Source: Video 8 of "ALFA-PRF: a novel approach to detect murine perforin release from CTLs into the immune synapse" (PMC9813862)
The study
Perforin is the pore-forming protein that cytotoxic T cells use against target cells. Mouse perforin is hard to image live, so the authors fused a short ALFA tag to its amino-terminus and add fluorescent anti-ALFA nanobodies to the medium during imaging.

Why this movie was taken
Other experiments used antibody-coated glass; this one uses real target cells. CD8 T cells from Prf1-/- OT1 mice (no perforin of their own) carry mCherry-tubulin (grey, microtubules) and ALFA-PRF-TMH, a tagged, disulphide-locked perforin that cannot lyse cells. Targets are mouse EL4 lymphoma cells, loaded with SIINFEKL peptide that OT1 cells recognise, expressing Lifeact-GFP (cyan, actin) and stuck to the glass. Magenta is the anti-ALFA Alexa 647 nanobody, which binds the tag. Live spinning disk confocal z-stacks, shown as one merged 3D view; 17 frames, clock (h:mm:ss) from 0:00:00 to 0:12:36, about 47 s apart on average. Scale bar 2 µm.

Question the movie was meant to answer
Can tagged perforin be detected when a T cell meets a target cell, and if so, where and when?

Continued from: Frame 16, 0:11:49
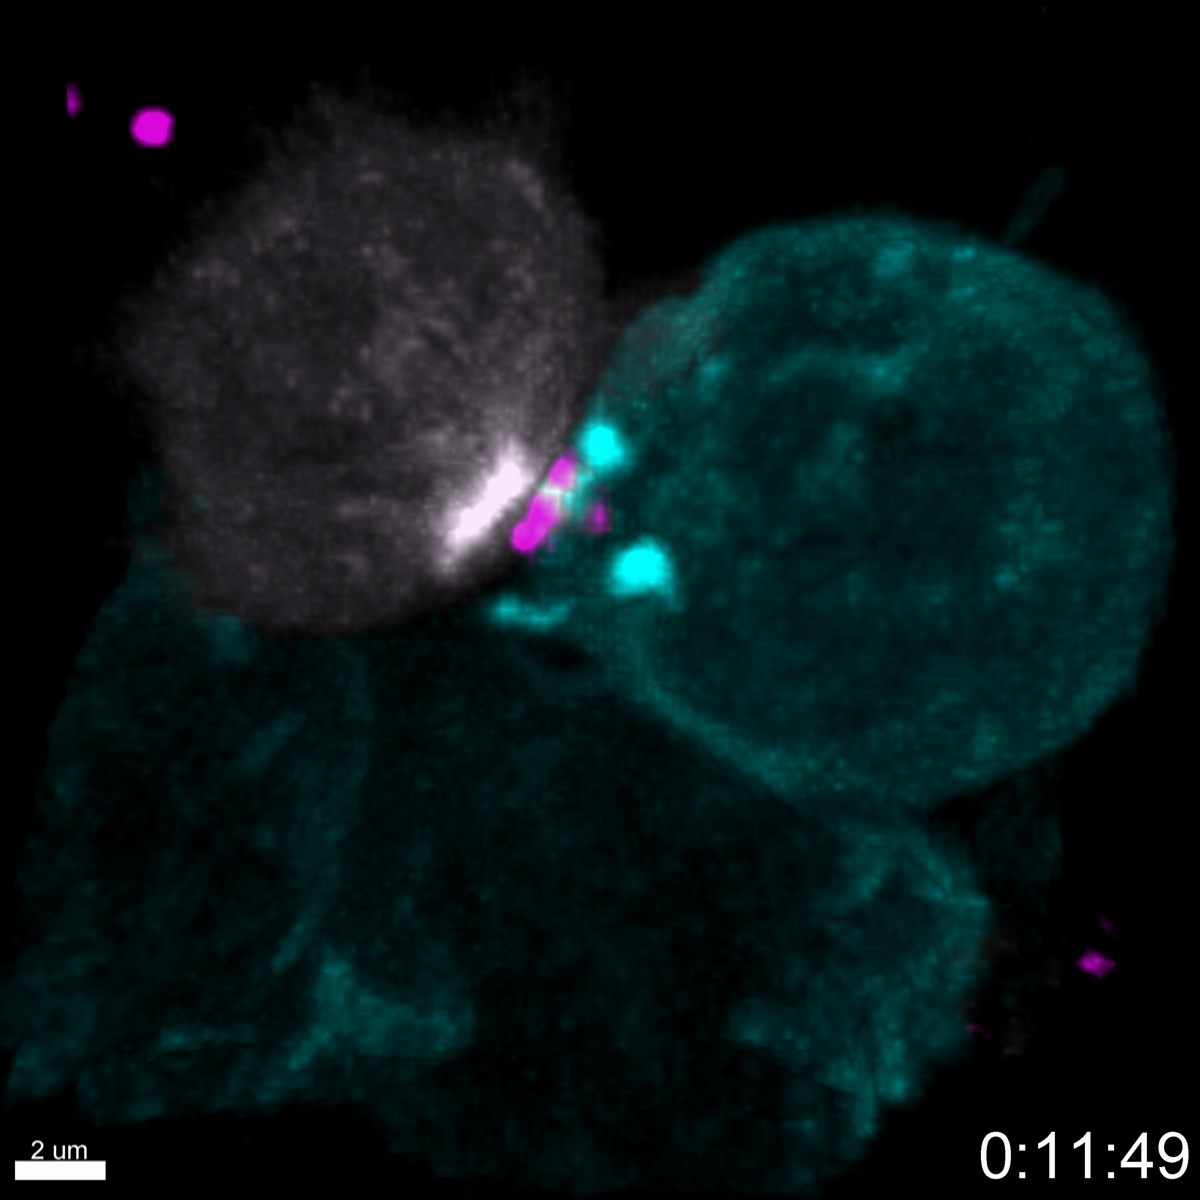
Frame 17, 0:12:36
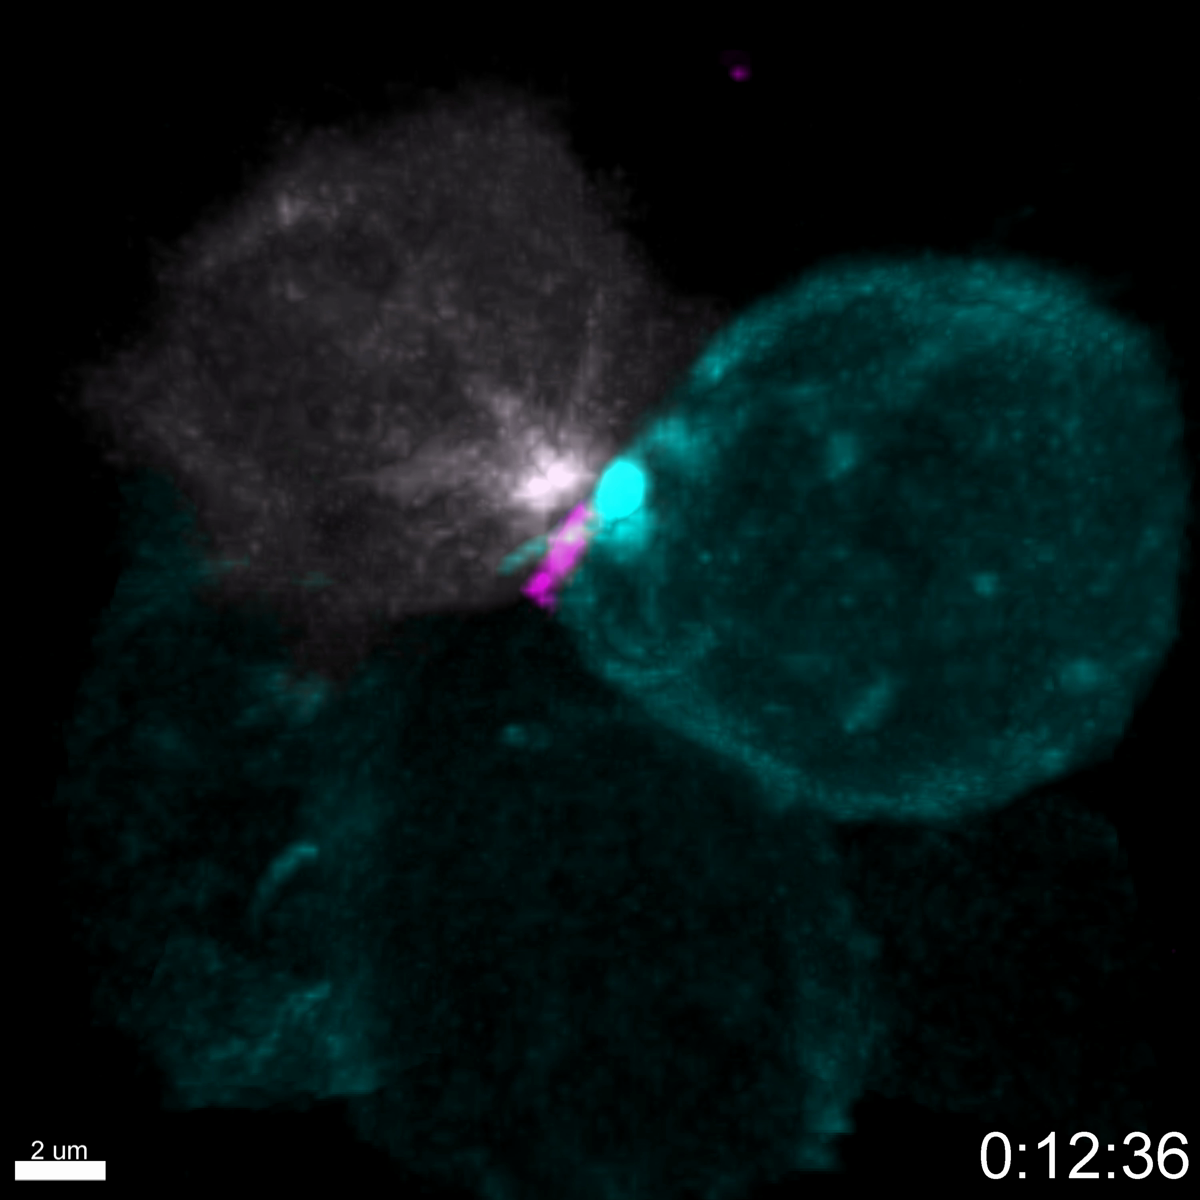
The T cell keeps its perforin deposit in the cleft while centrosome and deposit slide past each other along the synapse. The nanobody band stays about 2.4 µm long and becomes more continuous, so exposed perforin is being retained, with no clear sign of new fusion. The tubulin focus changes from a bar to a star of radiating microtubules and now faces one end of the band, the distance between their centres growing from about 1.1 to 1.8 µm. The focus shifts by about 1.3 µm, but the band moves about 1.1 µm as well and the target's contacted face also moves. This is therefore relative sliding, in which the deposit may be carried along with the target's surface, rather than a centrosome moving along a fixed deposit. The T cell also spreads a tubulin-poor lobe along the target's shoulder.

The nanobody spot inside the target has gone, weakening the case for uptake and favouring a transient membrane fold or overlap in depth. The two Lifeact clumps give way to one larger clump opposite the centrosome, perhaps by merging. A thin Lifeact strand about 1 µm long crosses the band toward the T cell, possibly target membrane pulled across, or depth overlap.

The target stays round with an even cortex away from the contact about 5 minutes after convincing exposure, as expected for lysis-dead perforin. Tagged perforin is therefore detectable at a real synapse, beside the centrosome and minutes after docking.

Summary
The cytotoxic T cell turns antigen recognition into local secretion by making a synapse, bringing its centrosome to it and releasing granules there. Here it crossed a gap to a rounded EL4 cell by 0:00:46, with its tubulin-rich end still at the rear, and spread along the target by 0:01:33. By 0:02:20 the tubulin focus, probably the centrosome, had docked less than 1 µm from the target, where it stayed close, with microtubules fanning rearward. The T cell then alternated between compacting and spreading while the target's contacted face tapered and rounded again, probably as pulling built up and relaxed. Target Lifeact gathered opposite the centrosome. A faint nanobody speck at 0:03:54 and a small pale spot at 0:04:42 and 0:05:29 hint at brief early perforin exposure, gone by 0:06:16. Exposure was probable at 0:07:03 and convincing at 0:07:50. A new deposit at 0:09:26 grew into a band about 2.4 µm long by 0:11:49, which persisted at 0:12:36, fitting repeated granule fusion or merging of deposits. The target kept a rounded, Lifeact-positive cortex, as expected for lysis-dead perforin.

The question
The movie answers yes fairly clearly for this one T cell. Tagged perforin is detectable in the cleft against a real target, close to the docked centrosome. It is convincing about 5.5 minutes after docking was first seen (0:07:50), with a probable start at 0:07:03 and possible weak, transient exposure from 0:03:54 to 0:05:29. It then builds from 0:09:26 to 0:11:49 and persists at 0:12:36. No signal marks the synapse at 0:02:20. Nanobody spots also occur away from the synapse, including before contact, so the case rests on position, growth and persistence. In the paper's empty-vector movie on activating glass, the frames checked show a free nanobody speck but no signal at the T cells, so stray specks need not be perforin; the same control with real target cells would be the closer test. In the companion movie with lytic perforin, a nanobody patch at the synapse is first prominent in the frame where propidium iodide floods the target. The merged view leaves uptake into the target and the exact membrane carrying the perforin unresolved.

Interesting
First, the target's Lifeact already brightens along the contact at 0:02:20, before any nanobody signal, and gathers opposite the centrosome by 0:03:54, when only a faint speck is present. With lysis-dead perforin too, pore damage is an unlikely cause. It could be a response to T cell force, or a defence: breast cancer cells that resist natural killer cells accumulate actin on their side of the synapse (PMC6563383). The accumulation is clear, but its cause is a guess. Compare targets lacking peptide or ICAM-1, and inhibit target actin and T cell myosin separately.

Second, sustained exposure follows docking by about five minutes, although weak exposure may begin within 1.5 minutes. In other OT-I T cells meeting EL4 targets, granules reach the synapse together with the centrosome (PMC4448150), so a later step such as fusion may be limiting here, or early secretion may be too weak to see. I am moderately sure of the delay to strong signal in this cell, not of the time of first release. Image granules, calcium and nanobody together across many synapses, at shorter intervals.

Third, exposed perforin stays as a band even as it and the centrosome slide apart (0:12:36). It may be bound to a membrane, perhaps the target's, trapped in a sealed cleft or continually replenished; I am sure of the persistence but not the mechanism. Photobleach the band, follow its recovery, and compare membrane-binding mutants with membrane dyes in single z-slices.

